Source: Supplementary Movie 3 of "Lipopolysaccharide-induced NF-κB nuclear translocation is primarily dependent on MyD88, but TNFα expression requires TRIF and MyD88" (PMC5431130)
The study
The authors film single immortalized mouse bone-marrow-derived macrophages (iBMDM), wild-type or lacking the adaptors TRIF, MyD88 or both, after adding lipopolysaccharide (LPS), and ask what each adaptor contributes to NF-κB movement and TNFα promoter activity. The cells stably carry EGFP-tagged p65 (NF-κB) and mCherry driven by a TNFα promoter.

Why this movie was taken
It appears to be the transmitted-light (bright-field) channel of the wild-type recording; the label reads WT. The text never cites this movie, so the channel is inferred from the frames and file order, and the LPS treatment (500 ng/mL in the main experiment) and match to the fluorescence movies are likely but not stated. No fluorescent reporter is visible. Bright-field images were used to outline cell bodies for measurement; cells that touched another or divided were excluded. Single grey panel, 40× objective with 2× zoom, one frame every 3 min, printed clock 0 to 897 min. No scale bar.

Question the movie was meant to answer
Not stated; it can be used to ask how the outline, position and contacts of each wild-type cell change during the recording, and which cells stay separate enough to measure.

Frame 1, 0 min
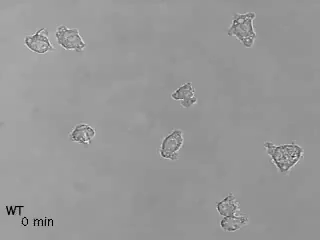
These are wild-type mouse macrophages, adherent sentinel cells whose cortical actin continually pushes out ruffles and short protrusions to grip the substrate and sample their surroundings. When LPS reaches TLR4, the receptor signals through MyD88 at the plasma membrane and, after endocytosis, through TRIF. Both arms lead to IκB degradation, p65 entry into the nucleus and transcription of targets such as TNFα. Here both adaptors are intact, so this is the reference response, but transmitted light shows only the cells' bodies; p65 and promoter activity are not visible. LPS has probably just been added.

At 0 min about nine cells sit sparsely, and most are compact and only modestly spread, with small lobes or ruffled margins rather than broad lamellae. The cell at upper left raises a thin curved fold, probably a membrane ruffle, while the large triangular cell at far right is anchored at its corners and has a granular interior, consistent with abundant vesicles. Outlines already differ from cell to cell, so this variety cannot be credited to LPS. Most cells stand alone and could be outlined individually. The two at the bottom touch, perhaps as recent daughters or by chance meeting, and the upper-left neighbours are separated by only a narrow gap.

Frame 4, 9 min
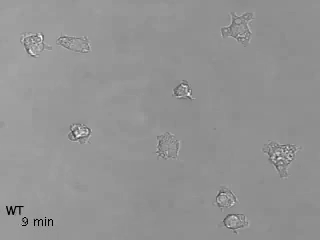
The macrophages are rebuilding their edges within minutes, through actin-driven protrusion and probably myosin-driven retraction, while their bodies move little. The lower touching pair comes apart: the upper cell extends a lobe away from its neighbour at 3 min, when only a narrow bridge still links them, and a clear gap is open by 6 min. Both cells can now be outlined separately, although this does not show whether they were sisters.

The far-right cell looks rounded at 6 min, but several separate cells turn bright and dark-rimmed in that same frame, so a focus shift probably hides its thin edges. By 9 min its two upper corners are visible again and its lower corner has become a broad process, so its corners may mark adhesions that last. The upper-right cell becomes star-shaped and the right-hand cell of the upper-left pair elongates. The cell below centre gains a frilled edge, but focus may add to its flatter look.

This is probably too early for NF-κB-driven gene products to reshape cells. Rapid LPS-induced ruffling is possible, but ordinary motility explains it equally well without an untreated control.

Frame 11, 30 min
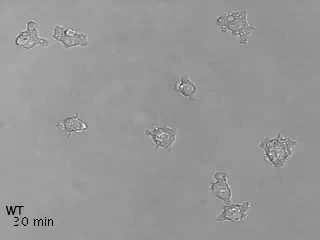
The macrophages keep cycling between protrusion and retraction without settling on a direction, so most are still exploring in place. Nearly all shift slightly the same way, which suggests stage drift rather than shared migration. The below-centre cell contracts by 15–18 min, then sends out processes and spikes by 24 min. The left cell throws out a long point at 18 min and two horns at 21 min, draws them in by 24 min, then flattens with fine spikes by 30 min, while the central cell spreads at 18 min and rounds up again by 24 min. The cells are evidently not remodelling in step.

The lower pair's separation proves temporary: the upper cell tapers toward its neighbour and touches it by 27–30 min, with a broad lobe at its opposite end. That lobe could be a leading edge and the taper a trailing tail, but the pair can no longer be counted as isolated.

The upper-right cell holds a round, clear vacuole, possibly a macropinosome. In the paper's EGFP-p65 film of this same field, p65 has filled most nuclei by now, so LPS signalling has begun, but these shapes do not report it.

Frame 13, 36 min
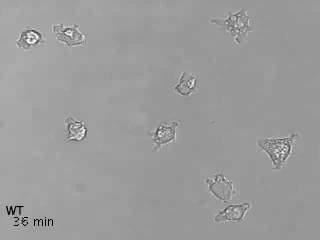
The macrophages are still turning protrusions over within one or two frames, each on its own schedule. The upper-left cell withdraws both processes by 33 min, exposing round vacuoles, then draws up into a taller, more refractile body by 36 min, probably by cortical contraction with loss of adhesion. Its neighbour smooths into a spindle, then broadens again. The left cell loses its flat, spiky form by 33 min. The far-right cell instead pulls its frilled margin into a triangle with extended corners, as if tension is gathering between a few adhesion sites.

In the lower pair, the upper cell retracts its broad lobe by 33 min while a thin stalk holds it to its neighbour, then grows small knobs, so that lobe was not the stable leading edge I suggested. By 36 min only a tip-to-edge contact or tiny gap remains, so isolation is uncertain.

The upper-right cell's vacuole persists while its arms are rearranged, ending with a long new process. None of this distinguishes LPS signalling from baseline motility.

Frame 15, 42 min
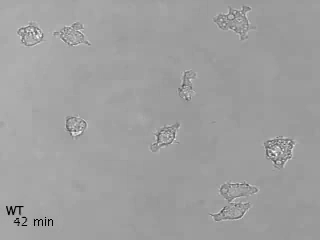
The macrophages are still switching between contraction and respreading, and none keeps a polarity for long. The left cell shows this best: it draws into a taller, refractile spindle with two pointed ends at 39 min, probably pulling against two adhesions, then loses both points and is rounded by 42 min. The far-right cell gives up its long corners just as quickly and becomes compact and frilled, so its triangular tension was brief. The upper-left cell goes the other way, losing its refractile look as it probably relaxes and flattens.

The central cell rounds up around a narrow process at 39 min, then stretches into a column with a flared tip, perhaps a new leading edge. The upper-right cell replaces its long arm with a broad, vacuole-rich lobe, and its clear vacuole persists.

In the lower pair, the upper cell pushes a lobe against its neighbour at 39 min, then elongates alongside it while still apparently touching at one point. The contact is therefore renewed, which makes this pair unsuitable for isolated-cell measurement here.

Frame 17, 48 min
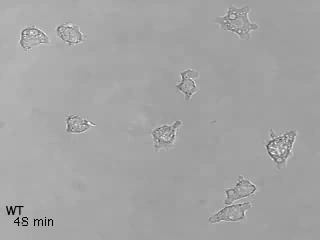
The macrophages keep exchanging one set of protrusions for another, but a few processes now outlast a single frame. The far-right cell pushes out a broad lobe at 45 min and loses it by 48 min, leaving a thin spike that may be a retraction fibre still stuck to the substrate. Its opposite upper arm and lower tip survive, so adhesion probably decides which protrusions last. The clear vacuole near that tip may be a macropinosome.

The central cell's body bunches up and turns refractile at 45 min, then flattens slightly closer to its flared tip. This gives modest support to that tip being a leading edge. The below-centre cell keeps its upper arm but withdraws its opposite lobe, while the left cell draws out a refractile point by 48 min.

The upper-left cells remain apart as the right one absorbs its processes. The lower pair separates by 45 min, but the upper cell's lobe nearly closes the gap again by 48 min, so their isolation is still brief and doubtful.

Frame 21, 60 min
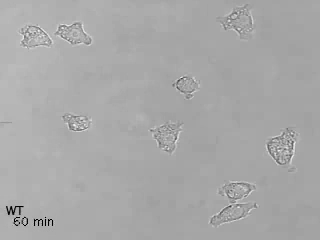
The macrophages are still testing adhesions and giving most of them up, and an hour in no cell has moved clearly away from its starting place. The central cell shows this: its flared process shortens by 51 min and is gone by 54 min, leaving a small refractile body in nearly the same spot. I was therefore wrong to favour that tip as a leading edge.

The far-right cell grows a new arm from 51 to 57 min, first as a thin, probably lamellar sheet, then withdraws it by 60 min. Its upper arm survives, while its lower foot spreads and then thins to a remnant, as if adhesion there is failing. The below-centre cell loses its upper arm and regrows one at the same corner by 57 min, perhaps from a lasting adhesion or local actin activity.

In the lower pair, the lower cell stays a spindle throughout, unusually stable here. The upper cell opens a gap by 51 min, then sends a lobe back and appears to touch it again by 60 min. The upper-left cells nearly meet but remain separate.

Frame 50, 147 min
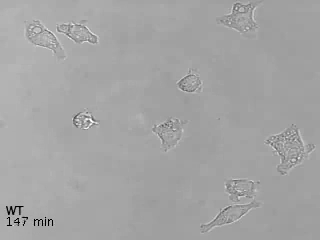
Some macrophages now hold a more spread or elongated shape, while others stay compact, so the population is diverging rather than changing together. The far-right cell regrows its lower foot by 75 min, so that adhesion site had not failed for good. It then pushes out a side process by 90 min and is a broad polygon by 102 min. It stays broader than at 60 min although its arms keep changing, which suggests adhesion is now outlasting retraction. The lower spindle lengthens gradually along its existing axis and its ends thin, while the upper-left cell elongates, shortens around 102 min and extends again.

The left and central cells stay small. The left one ends refractile and folded, probably contracted. Transcription-dependent effects of LPS are now plausible, but ordinary spreading could also explain these differences.

No cell divides or migrates far. The lower pair has a clear gap at 90 and 132 min, but a lobe narrows it again by 147 min, so isolation remains fragile.

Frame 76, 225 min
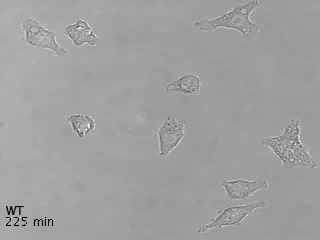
The macrophages continue to diverge: some now hold an axis or a spread area for over an hour, while others keep contracting and respreading. The upper-right cell makes the clearest change. One corner reaches out at 165–171 min, pulls back at 174–177 min, extends again from 180 min and is a long arm from about 192 min, still varying in length but present at 225 min while the opposite corners hold. This suggests repeated actin-driven extension, increasingly held by adhesion along the arm. Its large clear vacuole persists, now close to the corner opposite the arm.

The far-right cell swaps corners but stays broad and granular, supporting lasting adhesion. The lower spindle and the upper-left cell keep their axes, but the right-hand neighbour of the upper-left cell reaches over with a pointed process at 150–153 min and apparently touches it before drawing back, so that pair briefly stops being isolated. The left cell alternates between refractile bunching and slight flattening without spreading, and the central cell's broad knob at 225 min is too new to call a leading edge.

The lower pair nearly meets at 198 and 213 min, then shows a clear gap. No cell divides. LPS-induced spreading remains possible, but shape alone cannot show that these differences reflect NF-κB activity.

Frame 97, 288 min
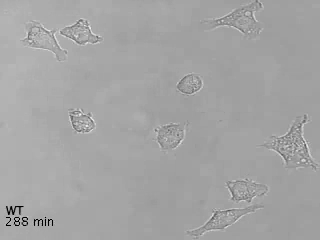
The macrophages are holding onto adhesion patterns more than exact shapes. The far-right cell remodels its upper arm from a broad, blunt extension at 246 min to a thin stalk with a knobbed tip at 258 min, then broadens and narrows it again, yet remains a three-cornered, granular cell. Its lower corner reaches the image border by 273–282 min, so its whole outline is not always available. The lower spindle extends its far end along its existing axis. The upper-right arm outlasts the interval but tapers by 276–288 min, as if adhesion or extension is weakening there.

The central cell has withdrawn its knob by 228 min and stays compact apart from brief points around 240 and 255 min, so that knob was not a leading edge; mitotic rounding is possible, but no division follows here. The below-centre cell also shortens into a rounder body with fine spikes, probably including retraction fibres.

The upper-left cell broadens and gains corners, interrupting its spindle shape. One corner appears to meet its neighbour's tip at 282 min, and only a narrow gap shows at 288 min, so their isolation lapses briefly. The lower pair stays narrowly separate. This mix of spreading and contraction still cannot be assigned to LPS.

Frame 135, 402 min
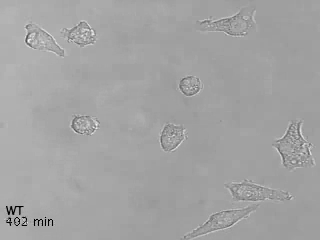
The macrophages are still separating into elongated, adherent cells and small, weakly spread ones. The clearest change is in the upper cell of the lower pair. It repeatedly lengthens and shortens the same corner, out at 351 min and short again at 381 min, then draws it into a long process by 393–402 min. Actin-driven extension at a long-lived adhesion or protrusion site probably explains this. Its neighbour remains a spindle, and a narrow gap still separates them, but the spindle's far end reaches the image border at times from about 300 min and through most of 366–408 min, so its whole outline may not be measurable.

The upper-right arm broadens again and persists, so its earlier taper was not lasting failure. The upper-left cell returns to a tapered shape on its old axis, so its spindle phase had not ended; its neighbour stays close but separate. The far-right cell keeps its upper arm while its side corners shorten by 402 min.

The central cell has stayed compact for nearly three hours without dividing, making mitotic rounding unlikely; weak spreading or sustained cortical tension fits better. The left cell also ends rounded. With only shape visible, these differences cannot be tied to LPS.

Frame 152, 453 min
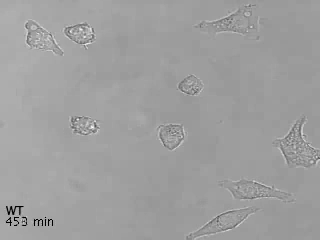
The macrophages mostly keep their established shapes, but the upper-right cell again spreads at the end opposite its long arm. Thin margins had come and gone there earlier; now two corners push out by 420-426 min, and by 453 min a broad, thin sheet with a nearly straight edge links them, while the arm narrows to a point. Branched actin probably drives the sheet, making it a candidate front with the arm as tail, though the body has not advanced. The round, clear vacuole persists at this end, a stable compartment while the margin around it turns over.

The far-right cell keeps its upper arm but repeatedly extends and withdraws a lower side corner. It bunches up around 444 min, then meets the image border again, as it has repeatedly in this interval, so its full outline is lost in those frames.

The upper cell of the lower pair remains elongated, apart from its neighbour, supporting sustained adhesion. The central cell gains small corners without truly spreading, and the left cell only ruffles in place. No cell divides.

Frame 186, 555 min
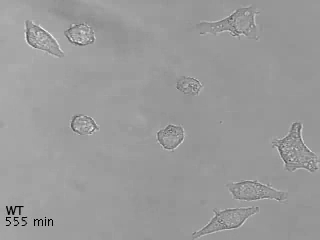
The macrophages mostly keep their adhesion patterns, but the elongated cells pull in slightly and the compact ones stay compact. The upper-right cell shortens its long arm by 486 min, re-extends it within minutes, and repeats such cycles before ending with a blunt arm. Its opposite sheet becomes a concave edge strung between two corners while the body stays put. This weakens my front-and-tail reading and fits tension between lasting adhesions better. Its clear vacuole persists.

The lower spindle shortens and shows a side corner at 555 min, like the short ones it has tried and withdrawn before, so its two-ended axis still holds. Its neighbour also shortens, and a narrow gap still separates them. The upper-left cell broadens and nearly meets its neighbour at 504 min, then returns to its old axis.

The left cell changes from bunched to rounder by 471 min, with only small spikes or folds afterwards, and the below-centre cell briefly elongates before rounding again. Neither divides, so weak spreading is likelier than mitosis. The far-right cell remodels its lower corners but keeps its upper arm. None of this can be assigned to LPS.

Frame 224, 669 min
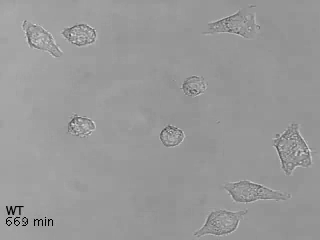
The macrophages keep their split between anchored, elongated cells and weakly spread ones, but some anchored cells now pull in. The lower spindle gradually withdraws the end nearest its neighbour and thickens into a rounder body with two pointed ends, probably as cortical tension outpaces adhesion at the tips. Its neighbour keeps its long process, and a narrow gap still separates them. The upper-right arm also shortens, leaving a triangle with a concave edge, which again fits tension between adhesions. Its clear vacuole lasts until at least 630 min but is hard to find by 669 min; it may have shrunk, fused or left focus.

The far-right cell contracts around bright vesicles at 594 min, then broadens and absorbs most of its upper arm, while that corner stays attached. It ends clear of the border, so its outline may be measurable again.

The below-centre cell becomes smaller and rounder by 612 min and stays so, without dividing. The upper-left pair remains apart. LPS cannot be singled out as the cause.

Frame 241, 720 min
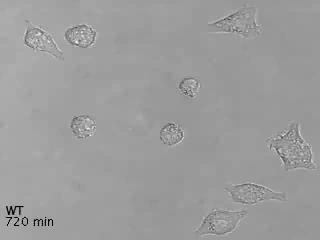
The macrophages keep their divided state: weakly spread cells become rounder, while anchored cells remodel around existing adhesion sites. The right-hand cell of the upper-left pair withdraws its pointed end by 678 min, tries small corners at 687 and 702 min, and ends nearly round, probably because cortical tension outpaces adhesion. The left cell also throws out a brief point at 702 min and a fold at 711 min before rounding, so its cortex remains active without gaining spread area. The central and below-centre cells stay small and round, again without dividing.

The far-right cell repeatedly extends and pulls back a side process, out at 675, 693, 699–708 and 720 min but short at 681–684, 696 and 711–717 min, while its upper corner holds. Repeated regrowth there suggests local actin activity or a surviving adhesion.

The upper-left cell's far end thins to a point, perhaps a retraction fibre. The upper-right cell remains a triangle, and the lower pair stays narrowly separate. None of this isolates an LPS effect.

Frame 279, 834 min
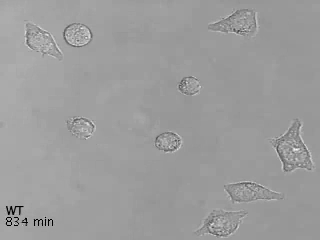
The right-hand cell of the upper-left pair appears to enter mitosis. Its edge changes from ruffled to smooth between 768 and 771 min, flickers slightly, and from about 789 min is an evenly outlined disc or ball with scattered granules, holding through 834 min. In the EGFP-p65 film of this same field, the dark nucleus disappears at the same step, 768 to 771 min, as if the nuclear envelope has broken down. A dark band then lies across the cell at about 783–801 min, probably condensed chromosomes at or near a metaphase plate that exclude p65. Adhesion loss and cortical tension would round the cell for division, but an hour later no furrow has formed. In the paper's recordings of cells lacking TRIF or both adaptors, similar smooth, round cells divide.

The left cell, by contrast, keeps throwing folds and spikes, so its compact shape does not mean mitosis. The below-centre cell shifts by roughly a third of its diameter away from the central cell without a lasting protrusion, probably creeping or sliding on weak adhesions.

The far-right cell keeps extending and withdrawing its side process while holding its corners, and the upper-right cell loses one corner opposite its surviving arm. The lower pair stays narrowly separate. One cell's mitosis cannot be assigned to LPS.

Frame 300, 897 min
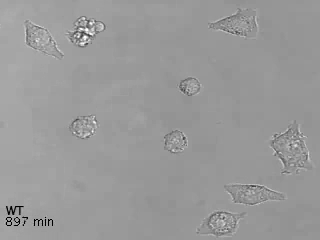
The right-hand cell of the upper-left pair dies, most likely in mitosis. It stays round, with tiny knobs coming and going from about 855 min and clear knobs by 879 min, then breaks abruptly into refractile lobes by 882 min, 111 min after it smoothed, without forming two daughters. The lobes keep rearranging through 897 min, so blebbing continues. In the EGFP-p65 film of this same field no interphase nucleus reforms before the break-up, and the lobes still hold EGFP, so their membrane has probably not ruptured. Apoptosis fits this best: caspases activate ROCK, and actomyosin contraction drives membrane off the cortex as blebs. Abnormal blebbing during a failed division is the main alternative, and lytic pyroptosis fits less well. Cells held in mitosis by drugs can die through mitochondrial permeabilization and caspases [PMC3006339]. This outline no longer represents a normal interphase cell.

LPS can kill macrophages through TRIF in sensitized cells, but light is another candidate, since intense 488 nm imaging prolongs mitosis in human cells [PMC10620154]. One death cannot decide. The other compact cells remain intact: the left one pushes out a lobe at 855 min and withdraws it by 864 min. The far-right cell stays spread with a more jagged edge, and the lower pair stays narrowly separate.

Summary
Macrophages balance actin-driven protrusion and adhesion against cortical contraction. LPS sensed by TLR4 signals through MyD88 and TRIF to NF-κB, but this movie shows only cell shape. The paper's EGFP-p65 film proves to be the same field on the same clock, and there p65 fills most nuclei by about 30 min, so these cells did respond. For the first hour, the nine wild-type cells extend and withdraw processes within minutes, out of step, with little net travel. From about 75 to 225 min they diverge. The far-right cell becomes a broad polygon, with about twice its starting outline area by 288 min; the upper-right cell grows a long arm, and the upper-left cell and the lower spindle elongate. The left and central cells stay compact, and the below-centre cell joins them later. Adhesion probably stabilises the spread cells, while tension or weak adhesion keeps the others small.

Some anchored cells later pull in: the lower spindle thickens by 669 min, and the upper-right cell shortens to a triangle. The upper-left pair's right-hand cell becomes smooth and round at 771 min as it appears to enter mitosis, and breaks into lobes at 882 min, most likely dying before division. No division is completed.

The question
The movie answers this question partly. Outlines change in every cell, as 0, 42, 225 and 897 min show, but positions change little, and part of the early shared shift is probably stage drift. The lower pair touches at 0 min, separates by 6 min, and meets again around 27–30, 42 and 60 min. It is later mostly separate by a narrow gap (225, 555 and 897 min). The upper-left pair is usually apart but apparently touches at 150–153 and 282 min.

Only the left, central and below-centre cells stay clear of neighbours and borders throughout. The upper-right cell is isolated too, but a corner reaches the border repeatedly between about 90 and 480 min. Border contact intermittently compromises the far-right cell, mainly from about 270 to 625 min, and the spindle from about 300 min. The dying cell is unsuitable from 771 min. Without an untreated control, no shape change can be assigned to LPS.

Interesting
First, one cell probably dies in mitosis. Ruffling stops in the same 3 min step in which its p65-free nucleus disappears, a dark plate-like band follows, and blebbing comes 111 min later. I am confident of the sequence, fairly confident of mitosis and less sure of the cause. In the paper's double-mutant film, round cells divide within about an hour, so this mitosis seems prolonged. Light may contribute, since 488 nm exposure prolongs mitosis in human cells [PMC10620154]. A chromatin marker, caspase-3 and membrane-integrity dyes, and unilluminated controls would test this.

Second, no wild-type cell divides successfully in 15 hours, yet cells lacking TRIF or both adaptors divide in the companion films. LPS signalling through the adaptors might restrain the cell cycle, but nine cells in one field are few and the lines may differ. A FUCCI reporter with and without LPS in all genotypes would help.

Third, spread and compact states coexist for hours, and processes often regrow at the same corners. Lasting adhesions may hold a cell's state. I am confident of the persistence and only moderately of the cause. In the matching mCherry film the central and below-centre cells become brightest, but the compact left cell stays much dimmer, so compact shape alone does not predict promoter output. Imaging paxillin and actin, blocking integrins or myosin, and correcting reporter traces for cell height and expression would test this.

